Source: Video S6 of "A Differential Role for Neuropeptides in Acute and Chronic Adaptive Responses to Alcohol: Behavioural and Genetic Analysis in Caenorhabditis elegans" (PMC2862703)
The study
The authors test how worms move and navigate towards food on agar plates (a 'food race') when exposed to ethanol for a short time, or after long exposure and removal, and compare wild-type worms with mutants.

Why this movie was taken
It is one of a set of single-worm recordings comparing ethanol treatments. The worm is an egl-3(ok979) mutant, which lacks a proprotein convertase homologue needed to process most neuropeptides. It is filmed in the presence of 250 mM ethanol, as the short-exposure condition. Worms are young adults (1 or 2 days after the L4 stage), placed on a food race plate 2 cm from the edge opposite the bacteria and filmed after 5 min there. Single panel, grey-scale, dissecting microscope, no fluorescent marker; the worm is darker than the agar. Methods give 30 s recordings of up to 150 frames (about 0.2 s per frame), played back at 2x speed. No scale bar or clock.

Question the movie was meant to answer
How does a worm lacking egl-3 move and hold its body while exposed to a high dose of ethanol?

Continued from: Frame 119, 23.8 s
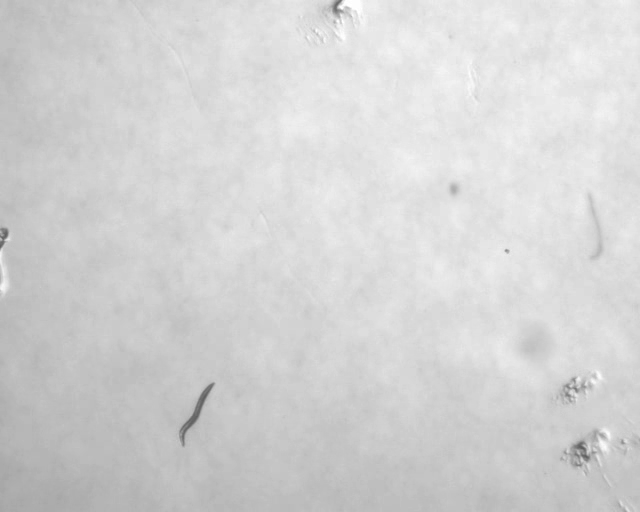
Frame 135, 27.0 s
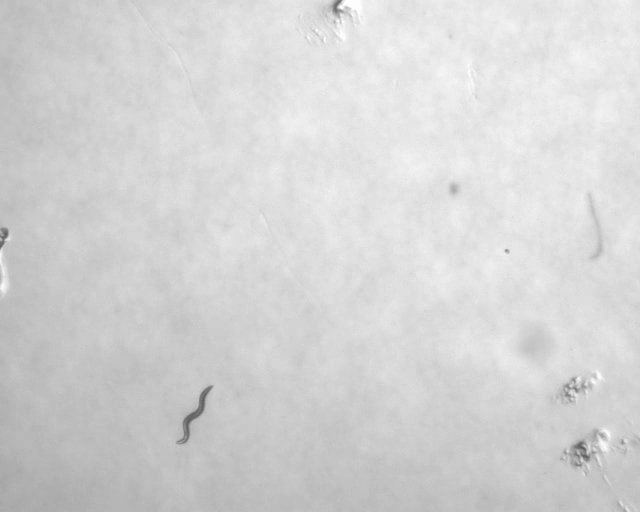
The worm restores moderate bends along its whole body but makes almost no forward progress. By about 24.8 s the head swings through straight and hooks to the other side, while the bend behind it passes tailward and the nearly straight rear regains curvature. The head then opens to almost straight by 26.0 s, as the mid-body bends drift back toward the head by about 5% of the body's length. Instead of crossing over, the head hooks again to the same side, close to a right angle by 27.0 s, and the bends resume their tailward shift. The tail is drawn in by about 4% of a body length, and the body ends roughly 4% shorter, so much of this is bending.

B-type motor neurons therefore still relay bends to the rear, and the flat rear at 23.8 s was transient, which weakens my idea that drive steadily fades along the wave. The aborted head half-cycle coincides with the brief headward drift, so forward drive itself probably faltered, perhaps toward a reversal that did not develop, rather than only the alternation between dorsal and ventral head motor neurons. Ethanol or lost peptide modulation could contribute, though spontaneous head sweeps look similar.

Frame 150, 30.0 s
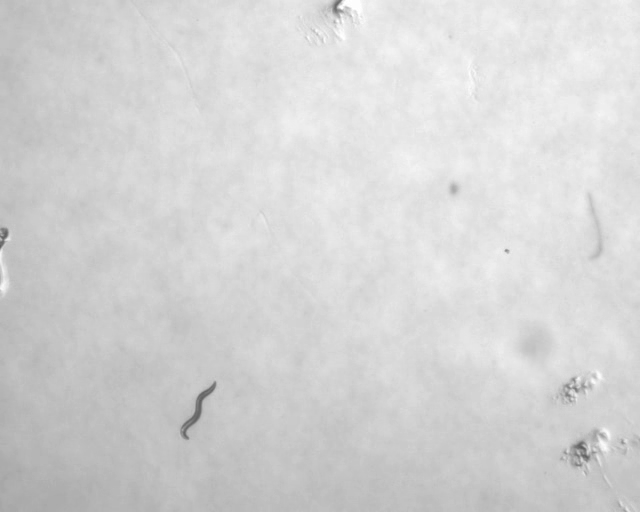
The worm ends its forward bout and begins another reversal, so its circuit can still switch direction late in the recording. Until about 28.0 s the head hook only opens, with the tail still; by 28.6 s the head has swung to the other side, completing the crossing it had aborted earlier. From about 28.6 s the tail pushes out by roughly 7% of a body length and forms a new counter-bend by 30.0 s. The head is drawn back further than that, partly because it curls into a fresh hook.

The new tail bend and the headward shift of the older bends again fit AVA-driven A-type motor neurons taking over. Those bends slide headward on the agar by about a tenth of a body length, so part of the thrust is lost to slip. This worm is not paralysed by ethanol: it makes waves both ways, but slip, pauses and opposing bouts limit its travel. Without an off-drug or wild-type comparison, the contribution of missing EGL-3 stays unresolved.

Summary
The worm crawls by passing alternating dorsal and ventral muscle contractions along its body. B-type motor neurons are known to carry forward waves and A-type backward ones, with command interneurons such as AVB and AVA biasing the choice. EGL-3 matures most of the neuropeptides that tune this circuit.

Under 250 mM ethanol, the worm started a forward wave (0–2.6 s) that flattened and slipped, backed briefly (about 2.8–4.0 s, 5% of a body length), then moved its front half forward with almost no travel (4.0–5.4 s). It reversed (about 6.0–8.5 s), went forward (8.7–10.7 s) and reversed again with a pause (11.5–15.9 s). A deep head bend (15.7–16.5 s) then passed into the body and opened a long but slow forward phase (about 16–28 s), with lulls and heavy slip. A last reversal began at about 28.5 s. Opposing bouts, pauses and slip left its mid-body within a tenth of a body length of its start, although it had backed by about a quarter of a body length at 16 s. The pale, probably pharyngeal streak at 18.7 s supports my choice of head; swapping the ends would swap the direction labels.

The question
The movie answers this clearly for one worm: an egl-3 mutant on ethanol is neither paralysed nor limp. It keeps a sinuous posture of roughly one and a half to two waves (0.0, 6.8, 18.7 and 30.0 s), and bends vary from shallow, with the rear nearly straight at 23.8 s, to deep along the whole body (around 16 s). Waves travel in both directions (6.8, 14.9 and 21.9 s), but locomotion is slow, about 4% of a body length per second, interrupted and nearly without net displacement.

The study's companion recordings give single-worm comparisons. An egl-3 worm without ethanol crawled about three to four times faster along its body, with somewhat deeper bends. A wild-type worm on ethanol was about as slow, with shallower bends and more slip, but it switched direction less and ended about 80% of a body length away. This fits ethanol slowing egl-3 worms as it slows wild type. Whether losing EGL-3 worsens or protects against the effect needs many animals.

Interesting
1. The worm starts four reversals in 30 s (about 2.8, 6.0, 11.5 and 28.5 s, the first very short). Forward drive may be poorly sustained, or ethanol or missing peptides may shift the AVA–AVB balance. I am confident of the switches, not the cause. Reversal counts across genotypes and doses, with AVA and AVB calcium imaging, would test this.

2. Bends often slide over the agar, most at 21.9–24.6 s, when they moved about six times further along the body than the worm advanced, and least at 13.9–14.9 s, when nearly all of the wave became travel. Overall about half of the wave is lost, against roughly a quarter in the egl-3 worm without ethanol and about 70% in the wild-type worm on ethanol, which bends least. This fits weak bending reducing thrust under ethanol, but surface moisture could too. I am fairly confident of the slip. Slip measured against curvature in many worms on matched plates would separate these.

3. The head's bends do not always reach the body: a counter-bend fades at 2.4–3.0 s, a bend enters only the front third at 4.0–5.4 s, and a half-cycle is aborted at 26.0–27.0 s, yet the deep head bend of 16 s travels well back. Head rhythm and body waves may couple intermittently; ordinary head sweeps and brief hesitations in direction are alternatives, so confidence is low. Calcium imaging of head and B-type motor neurons, plus egl-3 rescue in chosen neurons, would test this.

